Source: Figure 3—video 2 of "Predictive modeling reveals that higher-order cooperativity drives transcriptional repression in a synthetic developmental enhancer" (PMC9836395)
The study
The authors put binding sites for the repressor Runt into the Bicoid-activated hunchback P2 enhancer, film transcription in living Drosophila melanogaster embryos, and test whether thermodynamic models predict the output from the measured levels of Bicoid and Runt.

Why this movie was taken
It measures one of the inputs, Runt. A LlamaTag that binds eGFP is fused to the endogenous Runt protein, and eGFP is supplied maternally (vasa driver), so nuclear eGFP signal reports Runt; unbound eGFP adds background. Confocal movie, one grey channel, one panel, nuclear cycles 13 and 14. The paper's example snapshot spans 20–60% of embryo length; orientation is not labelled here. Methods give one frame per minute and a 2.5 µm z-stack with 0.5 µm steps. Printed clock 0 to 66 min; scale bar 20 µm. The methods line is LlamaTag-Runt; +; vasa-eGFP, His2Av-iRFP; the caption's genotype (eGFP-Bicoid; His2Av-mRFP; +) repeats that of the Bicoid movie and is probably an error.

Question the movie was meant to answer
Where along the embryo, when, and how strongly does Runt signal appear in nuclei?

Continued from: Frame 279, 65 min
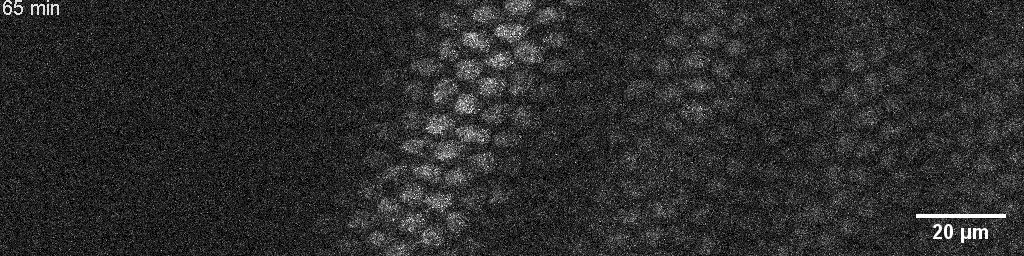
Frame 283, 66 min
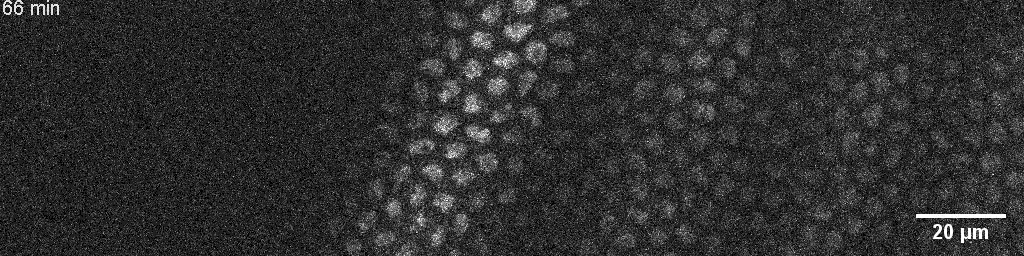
Runt's stripe nuclei have kept their protein, and the pallor at 65 min was blur: by 66 min the same neighbours are crisp again, having moved about 1–2 µm toward the scale-bar end. Such a quick recovery is too fast to credit to new synthesis. Some stripe nuclei now look lobed or notched, perhaps where Runt is excluded from nucleoli or as nuclei reshape late in cellularisation, but noise limits this.

The weaker groups beyond the interstripe sharpen too, at roughly the same spacing, supporting nascent second and third stripes. Nuclei between them also reappear, so Runt there is modulated, not absent.

About 43 minutes after nuclei first re-formed, still without another mitosis, Runt has passed from a smooth gradient to one strong stripe with weaker ones emerging. Outside the first stripe it remains undetectable. A repressor input to hunchback P2 would thus depend on both position and time, and eGFP background limits how low a Runt level can be read.

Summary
Runt made by the embryo captures maternal eGFP through its LlamaTag and carries it into nuclei. Nuclear signal above free eGFP therefore reports the repressor. Nuclei showed no accumulation at 0 min, formed faint patches at 2 min, and by 6–14 min held a smooth, slowly rising Runt gradient, highest at the scale-bar end. They released their contents at 15–16 min as cycle 13 ended in mitosis, and no nuclei were visible from 17 to 22 min, although a weak graded haze remained. Smaller cycle 14 nuclei refilled from 23 min and restored the gradient by 26 min; cortical or whole-embryo movement blurred them at 28 and 32 min. Nuclear signal peaked at about 30–31 min, then broad Runt declined. From 42–44 min the gradient began to resolve. Nuclei near the dim-side limit gained Runt, formed a continuous stripe by 51–53 min, and kept filling to 63 min, while neighbours toward the scale bar became an interstripe. Probable second and third stripes emerged by 57–59 min, and the second gained signal to 63 min. Local expression and Runt turnover together best explain this change; neither was measured directly.

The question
The movie answers this partly. It is clear on timing and relative position: Runt is graded in cycle 13 (6–14 min), lost from nuclei at mitosis (16 min), graded again in early cycle 14 (26–36 min), then concentrated in a stripe (53 and 66 min), with weaker stripes toward the scale bar. Beyond the first stripe, on the dim side, it is undetectable late in the movie. Anterior is probably the dim end, but unlabelled orientation prevents firm axis coordinates. Strength is only relative: by 66 min nuclei of the first stripe carry about twice the signal of the second and several times that of the interstripe. Absolute Runt requires background subtraction and calibration, and free eGFP, noise, focus, motion and possible bleaching limit weak readings. Without the histone channel, nuclei low in Runt cannot be measured.

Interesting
1. Nuclear Runt contrast disappears around mitosis (about 16–22 min), so target enhancers may briefly escape repression. I am confident of the loss, not of its consequence. Image Runt, histone and hunchback MS2 transcription together; blocking translation just before mitotic exit would separate re-import from synthesis.

2. The first stripe strengthens near its lateral edges before the middle fills (43–53 min), and one edge, where the second stripe also appears first, leads throughout. Runt transcription may start unevenly around the embryo; uneven focus is an alternative. Confidence is moderate. Combine runt MS2 with LlamaTag-Runt, imaging several embryo rotations.

3. Nuclei outside the stripes lose about half their signal or more between 31 and 63 min while the first stripe more than quadruples, suggesting Runt turnover within tens of minutes. However, eGFP is a shared pool: strong Runt nuclei might draw it from neighbours before membranes close, Runt might exceed it, and bleaching may add. Confidence in dimming is high, in cause low. Vary the eGFP dose, compare with Runt antibody staining, and measure decay after blocking translation.

